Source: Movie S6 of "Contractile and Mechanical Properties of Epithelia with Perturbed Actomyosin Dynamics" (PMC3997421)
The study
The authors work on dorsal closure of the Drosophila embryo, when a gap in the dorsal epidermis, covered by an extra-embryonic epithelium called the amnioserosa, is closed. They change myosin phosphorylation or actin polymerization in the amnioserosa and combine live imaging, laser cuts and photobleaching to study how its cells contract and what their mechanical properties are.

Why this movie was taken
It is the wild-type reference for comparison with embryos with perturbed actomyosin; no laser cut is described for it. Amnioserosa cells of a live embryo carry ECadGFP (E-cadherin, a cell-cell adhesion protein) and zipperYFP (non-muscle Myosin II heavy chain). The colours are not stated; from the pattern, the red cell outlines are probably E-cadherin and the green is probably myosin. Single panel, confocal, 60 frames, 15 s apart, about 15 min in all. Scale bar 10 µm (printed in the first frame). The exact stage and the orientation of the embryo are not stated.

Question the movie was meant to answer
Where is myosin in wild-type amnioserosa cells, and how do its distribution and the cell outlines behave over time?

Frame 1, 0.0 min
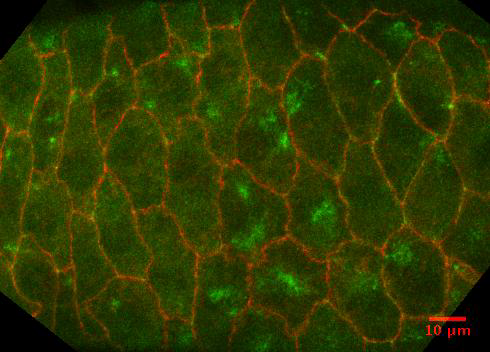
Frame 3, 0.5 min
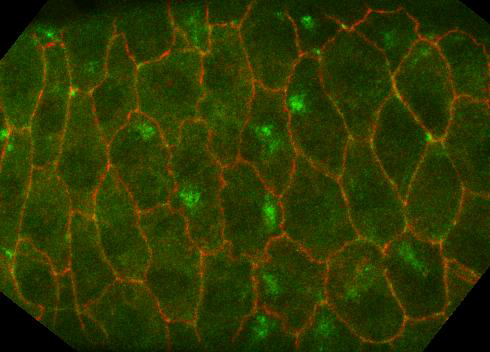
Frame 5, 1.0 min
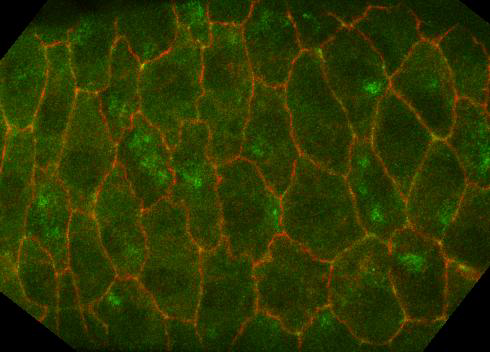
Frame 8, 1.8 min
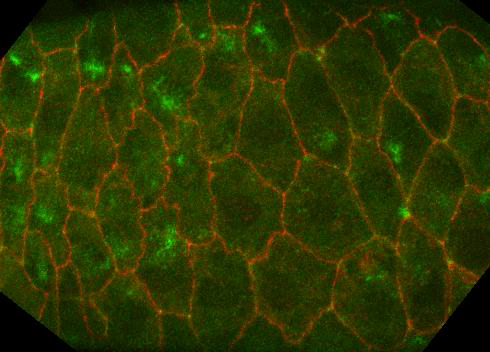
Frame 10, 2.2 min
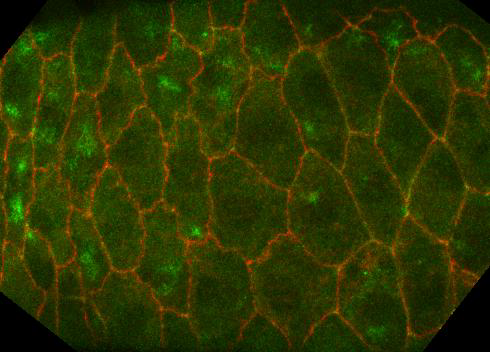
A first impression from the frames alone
One cell keeps internal E-cadherin-channel signal and small persistent puncta. Seen: this cell repeatedly shows a granular, E-cadherin-like haze inside its outline (about 0-0.5, 2.0, 6-7, 9.5 and 11.8-13.2 min) and small discrete bright spots (clear at 5.5-5.8 and 12.5-13.2 min). The spots are much smaller than medial networks, and most neighbours have dark interiors. The notes do not mention it. Established: some amnioserosa cells leave the sheet during closure, and E-cadherin can be internalised into vesicles. Inference: the cell could have high endocytic load, a domed apex, or be at an early stage of stress or extrusion. It still makes ordinary medial networks and does not extrude here.

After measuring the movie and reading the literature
One cell holds an E-cadherin patch and specks
In one normal fly embryo, 1 of about 45 amnioserosa cells in view held a lasting patch of E-cadherin-channel signal beside its nucleus, and separately a few recurring specks seen only in the myosin channel, while its medial myosin pulses went on through the 15 minutes filmed.

What cannot be tested here comes first: there is no z-stack, organelle marker, YFP-free control, second wild-type two-colour movie or longer follow-up. The finding concerns 1 cell of about 45 in one embryo.

The visible part is sound. Most interiors are dark, with a nuclear void and brief medial myosin foci. One lower-right cell carries a granular E-cadherin-channel patch on one side of its nucleus throughout. The cell is not brighter overall (rank 18 of 50), but its interior is the most uneven of 50. The patch reaches 0.94 of junction brightness, against 0.58-0.74 in the other 22 better-segmented cells. Pattern persistence is high (0.72) but not unique, since edge cell 65 has 0.75.

Bright compact spots recur in 40 of 60 frames, against at most 8 in any other cell; weak spots are common elsewhere. The spots are in the myosin channel, without integrated E-cadherin excess. Video chroma compression explains at least part of their whitish look. So patch and spots should not be merged into one endocytic load.

The patch looks intracellular: it is bounded by this cell's outline and nuclear void, and its shifts correlate with the outline. Against this, it moves less than the outline, the two windows overlap slightly without drift removal, and its centroid does not follow the cell centroid. Tissue beneath, or a fold, is thus not excluded, although cells with equally clear nuclear voids lack a patch.

Delamination is not supported within 15 minutes. Medial foci come and go, and area fluctuation is within the range of neighbours; the area decline is second steepest of 15 but inflated by early segmentation error. Published delaminating cells stop pulsing and stabilise medial myosin before puncta form. The cell's later fate is unknown.

Milder forms appear ordinary. Wild-type Movie S1 shows vesicles and a weaker perinuclear crescent, and E-cadherin endocytosis into vesicles is published at this stage. The mutant two-colour movies gave no clean equal, but some edge or badly segmented regions had similar scores. Figure 5D' of the source paper appears to show the same granular cell; the text I searched does not mention it.

Conclusion: a real single-cell outlier, most likely the extreme of known internal E-cadherin trafficking, with unidentified myosin-channel bodies. The cause is inference. A z-stack with Golgi, Rab11 and lysosome markers across many wild-type cells would settle it.

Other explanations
1. Apical dome or fold, or a different cut depth (about 20%). For: near-junction brightness; no z-stack. Against: green nuclear void 0.81 is like that of cells 18, 22, 64, 63 and 39 (0.79-0.84) without a patch, and void depth does not predict patch strength (r 0.28 over 22 cells).

2. Yolk, hemocyte or other tissue beneath (about 15%). For: patch moves less than the outline and not with the centroid. Against: bounded by this cell's outline and nucleus.

3. Early delamination (about 7%). For: myosin puncta occur in delaminating cells (PMC12402285); area trend -1.5%/min, second steepest of 15 cells. Against: cell 19 falls faster (-2.7) and cell 18 equally (-1.4); part of the trend is segmentation error in early frames; area fluctuation 0.070 lies within 0.04-0.13; transient medial foci continue. Not followed beyond 15 min.

4. Autofluorescent or degradative granules, for the puncta only: open. Lack of E-cadherin-channel signal is against a broad-spectrum granule, but the channel separation is not described.

5. Video compression: accounts at least partly for red at the puncta, not for green puncta or patch; Fig 5D' shows the granular patch independently of the video file.

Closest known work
PMC3208594 (opened, keyword passages), nearest: E-cadherin uptake into vesicles in ubi-DE-CadherinGFP embryos during dorsal closure. Same: internal E-cadherin in this kind of reporter. Differs: no single outlier cell with a lasting juxtanuclear patch in the passages read. What is left as new is only that outlier, n=1.

PMC12402285 (opened, keyword passages): delaminating amnioserosa cells stabilise medial myosin, then show actin and myosin puncta. Same: puncta in single cells. Differs: those cells constrict and stop pulsing.

PMC6291457 (opened, one passage and abstract): amnioserosa junction length depends on endocytic machinery; no such cell found.

PMC3817131 and PMC4792928 (not opened, abstracts only): E-cadherin/junction removal and Rab11 routing in other stages or tissues.

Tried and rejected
- First puncta detector (7 SD, strict) gave only 4 frames in this cell, though spots are plain by eye; replaced and checked at four thresholds.
- One script returned no output; rerun as checks.
- Haze-centroid test did not support co-movement; patch cross-correlation did. Both are reported.
- Puncta as E-cadherin vesicles: not supported by integrated colour.
- Whole cell E-cadherin rich: no, mean rank 18 of 50.
- Cell 20 as a second case: only mild, shifting haze.
- S8/S10 search: a few regions reach similar values (S8 cell 109 p97/median 1.81; S10 cell 58 1.91 and cell 6 SD/junction 0.18), but they lie at edges or have probable missed junctions; I did not resegment them.
- Non-overlapping, drift-subtracted motion test was not run.

